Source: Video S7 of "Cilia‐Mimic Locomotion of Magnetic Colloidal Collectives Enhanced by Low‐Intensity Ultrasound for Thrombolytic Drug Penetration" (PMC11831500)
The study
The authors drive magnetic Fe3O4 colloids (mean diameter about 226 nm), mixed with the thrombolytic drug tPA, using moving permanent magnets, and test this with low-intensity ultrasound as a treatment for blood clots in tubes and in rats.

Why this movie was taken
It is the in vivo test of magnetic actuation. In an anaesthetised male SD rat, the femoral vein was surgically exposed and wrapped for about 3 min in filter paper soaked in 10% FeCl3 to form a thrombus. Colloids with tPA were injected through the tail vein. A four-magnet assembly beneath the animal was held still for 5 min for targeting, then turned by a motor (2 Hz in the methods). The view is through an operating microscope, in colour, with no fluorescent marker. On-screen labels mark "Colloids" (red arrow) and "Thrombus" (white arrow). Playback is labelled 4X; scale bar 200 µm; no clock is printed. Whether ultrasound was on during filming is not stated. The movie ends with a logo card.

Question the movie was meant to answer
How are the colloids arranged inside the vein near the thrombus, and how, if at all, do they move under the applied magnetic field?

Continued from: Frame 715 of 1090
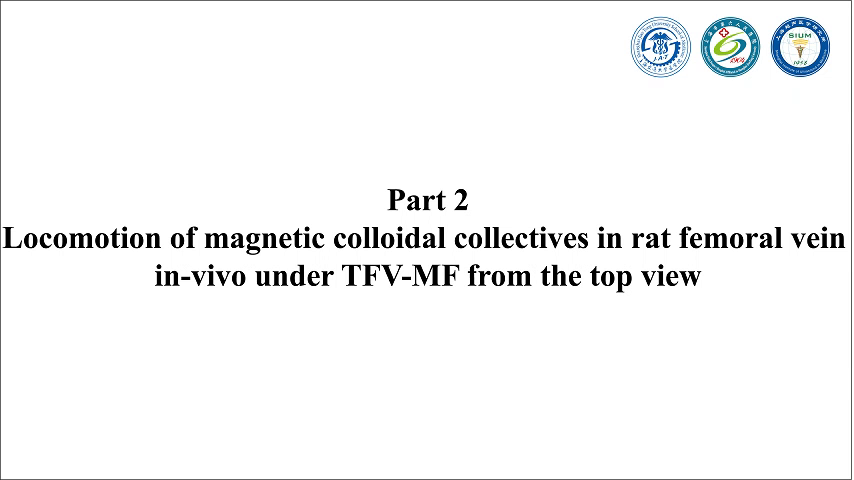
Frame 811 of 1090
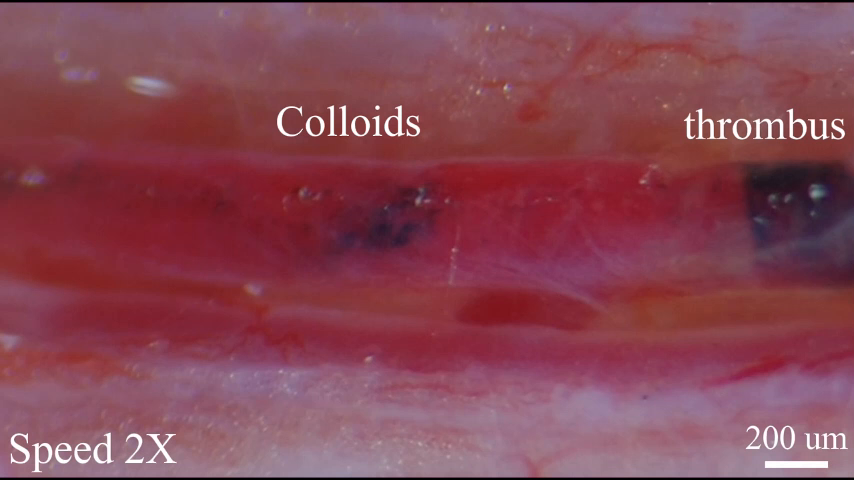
The colloids have formed a clumped collective at the start of Part 2, rather than the separate oblique chains seen early in Part 1. Dark clusters, roughly 300 µm long together, reach from near the wall farther from the neighbouring vessel to mid-vein, with scattered specks trailing along that wall away from the thrombus. Attraction between magnetised particles, or a field gradient drawing chains together, could produce such a clump. Individual chain tilt is hard to read, and a single view cannot show locomotion.

The collective's leading edge lies about 1 mm from the thrombus, similar to the end of Part 1. The dark red oval and branching vessel beside the vein match Part 1 too, so this is very likely the same vein from a new angle, though the gap in time is unknown. Particles resting on the floor would appear at the lower wall from the side and nearer mid-vein from above. Blood-filled vein separates collective and clot, with no obvious dark bridge of colloids. The thrombus again has a straight margin, while the arched strand is not clearly traceable; viewing angle or focus could explain that, so its absence is not evidence of lysis. Playback is now labelled 2X, so speeds cannot be compared directly with Part 1.

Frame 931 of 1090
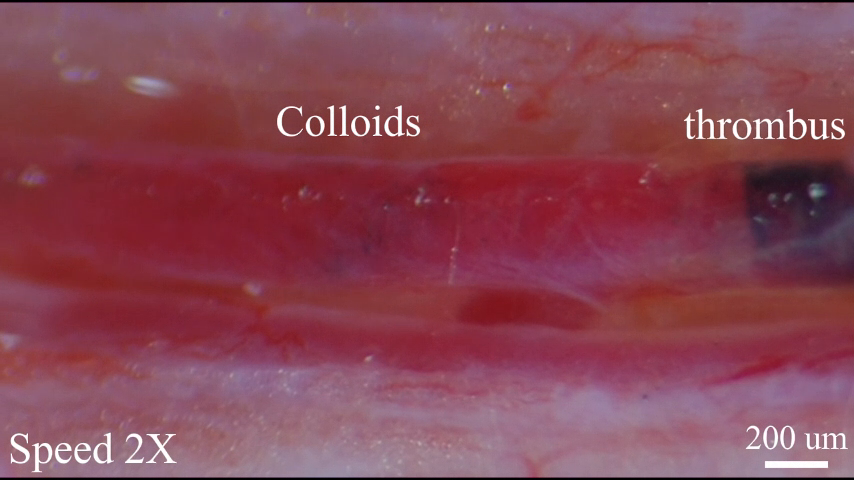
The colloid collective holds still, then turns, and finally loosens and pales. From about frame 829 its dense clusters swing: their long axes go from oblique, through nearly crosswise, to oblique the other way and almost along the vein within about 20 frames, as chains following a turning field should. As they swing, the clusters shift about 100 µm away from the thrombus and slightly toward the neighbouring vessel. At about frame 857 they break into a diffuse haze, which moves partly back toward the clot, so the shift does not last.

The haze then fades slowly, while small specks at its core begin to sway with a regular rhythm. The specks along the opposite wall fade too. Unlike the earlier blackouts, the clot and neighbouring vessels stay visible and steady, so these changes belong to the colloids. A steady field that starts to turn, slowly and then faster, would fit the sequence. Fast turning could split clumps into shorter chains, and the magnets beneath could draw particles deeper, where blood hides them.

The collective has turned and shifted, but without net travel to the clot. The thrombus margin holds, with no visible delivery or lysis.

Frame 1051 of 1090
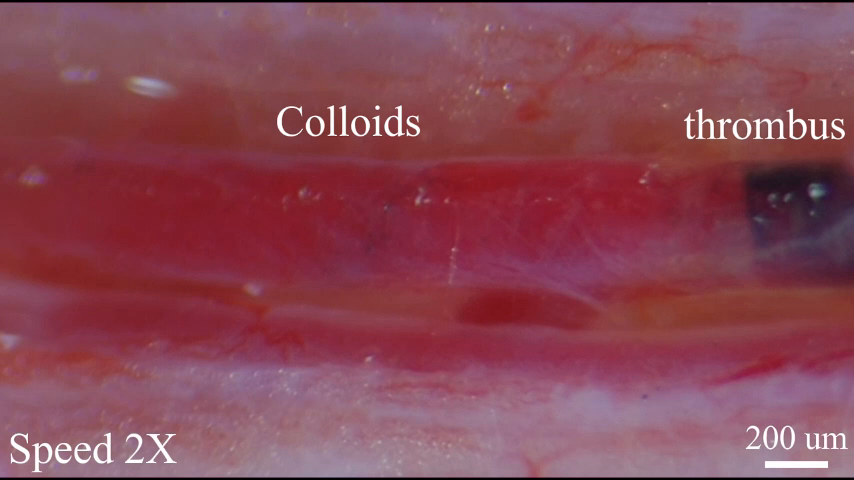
The colloids do not regroup into dark clusters, but those that remain keep turning. Small specks in mid-vein, about 1.1-1.2 mm from the thrombus, sway and change length with a steady rhythm of roughly 10-11 frames per swing, while the surrounding vein and neighbouring vessels show no comparable rhythm. They stay in place on average and keep their contrast, so they behave like short chains still answering a turning field. Because frames are sampled, the true turning could be faster than this apparent rhythm.

The diffuse haze around them goes on thinning. Most of the collective has probably broken into clusters too sparse to see, sunk under light-absorbing blood, or left unseen. A steady current should have carried off free particles, so the swaying remnant is probably held by the magnets or tethered at one end to the wall, in slow blood.

The thrombus keeps its straight margin and darkness, so neither delivery to the clot face nor lysis is visible. Part 2 therefore shows magnetic turning in place and a short, partly reversed shift, but so far no sustained locomotion toward the clot.

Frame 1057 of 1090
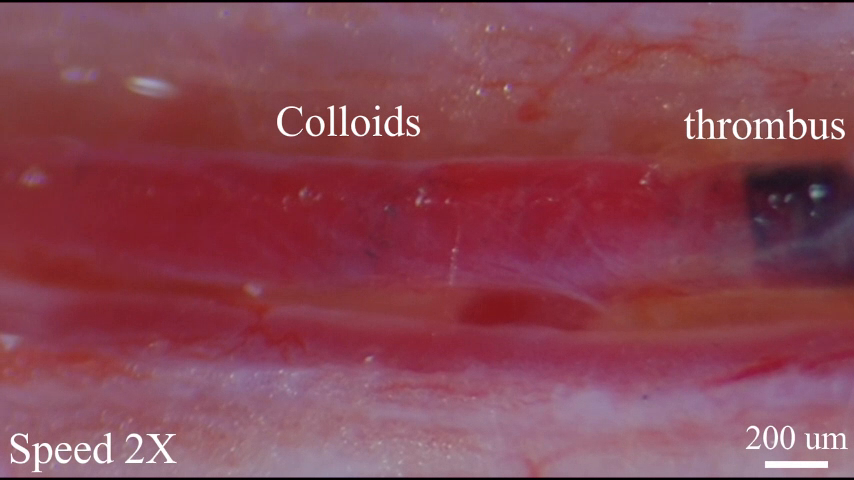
The colloid remnant keeps its place in mid-vein but is not still: its specks tilt within these few frames. A speck that stands nearly crosswise ends as a short streak lying oblique to the vein, and its neighbour shifts at the same time, continuing the regular sway while surface glints and tissue stay fixed. That shared timing points to short chains following a turning field rather than flicker. No dark clusters or long streaks return, so most of the earlier collective is still lost from view, by breaking up or by sinking under blood. The chains that stay are probably held by the magnets or tethered to the wall in slow blood.

Turning in place can stir blood only close to each chain, and the remnant lies about 1.1-1.2 mm from the clot. The thrombus keeps its margin and darkness, so there is still no visible delivery or lysis.

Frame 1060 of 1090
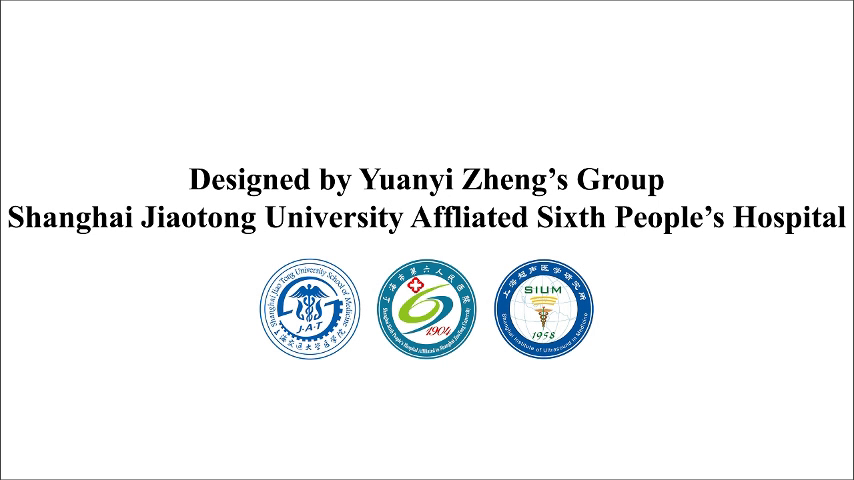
The vein was last seen with its swaying colloid remnant in mid-vein and its thrombus margin intact. The closing logo card then replaces it, so the system's later course, including any eventual lysis, is unrecorded.

Taken together, the movie shows that the colloids can assemble and be turned inside a living vein. In Part 1, seen from the side, steady oblique chains first travelled away from the clot. They then began to tilt rapidly, dropped to the lower wall, gathered from both sides and crept about half a millimetre toward the clot. In Part 2, seen from above, a clumped collective swung round, shifted about 100 µm and partly back, then loosened to a haze with small specks swaying in rhythm. Convergence from opposite directions and shared turning strongly favour magnetic forces over flow alone, but without a field-off control or a field readout this remains an inference.

Neither part showed colloids reaching the clot face or the thrombus shrinking. That does not rule out benefit from stirred tPA over longer times, which this clip cannot test.

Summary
FeCl3 injury and clot formation leave the rat femoral vein with a dark, apparently occlusive segment where flow should be weak. Magnetic colloids are meant to concentrate there and stir tPA toward fibrin. No clock is printed, so times are frame numbers. The cards say both parts use "TFV-MF": Part 1 is a side view at 4X, Part 2 a top view at 2X.

At frame 100, the colloids formed steadily tilted chain bundles, the nearest about 0.5 mm from the clot, which travelled away from it (to about 250). From about 253 the chains tilted rapidly and crossed some 150 µm to the vein's lower wall, probably its floor. They then converged from both sides and, from about 440 to 711, drew into a patch whose centre crept from 1.8 to 1.3 mm from the clot, across whole-view blackouts (643, 694).

In Part 2, a still, clumped collective (811) swung round from about 829, shifted about 100 µm away and partly back, then loosened to a fading haze (857-931). Its small remnant kept swaying rhythmically in place until the logo (1060). The clot margin never visibly retreated.

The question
Largely answered. The colloids are arranged as separate, roughly parallel chain bundles (100), later as a row and then a compact patch on the lower wall (340-711), and from above as a clumped collective (811). All stay short of the thrombus, at best about 0.5 mm early and 1 mm late.

They move in two ways. They travel: away from the clot first (100-250), then down to the wall and together, with a net half-millimetre creep back toward the clot (253-711). They also turn: chains tilt within a few frames in Part 1, clusters swing round in Part 2 (829-853), and the last specks sway about every 10-11 frames while tissue does not. Chains closing in from opposite directions along one vein cannot be carried by a steady current, so magnetic control is strongly favoured. There is still no field readout or field-off control, early travel could include flow, and frame sampling prevents checking the 2 Hz turning. Nothing shows delivery to the clot face or lysis.

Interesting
1. Travel reversed when turning appeared: steady chains moved away from the clot, tilting chains gathered and crept toward it (100-250 against 253-711). The start of magnet rotation, with chains working against the wall, may cause this; a moved magnet centre or changed flow could too. Confidence is high for the reversal, moderate for the cause. Test: record magnet angle and position with the video, reverse or stop the rotation, and track red cells by laser speckle or Doppler.

2. An arched strand kept its shape beside the thrombus while mobile chains changed (100-712). It could be a clot tail, damaged wall or particles trapped in fibrin. Moderately sure it is fixed; unsure what it is. Test: label fibrin and platelets, omit colloids in controls, and section the vein.

3. The thrombus boundary is strikingly straight and does not move (100, 523, 691, 811). It may record the edge of FeCl3-treated wall rather than the clot face. Low to moderate confidence; it would make surface darkness a poor measure of lysis. Test: compare it with fluorescent fibrin, ultrasound and histology, including FeCl3 veins given anticoagulant.

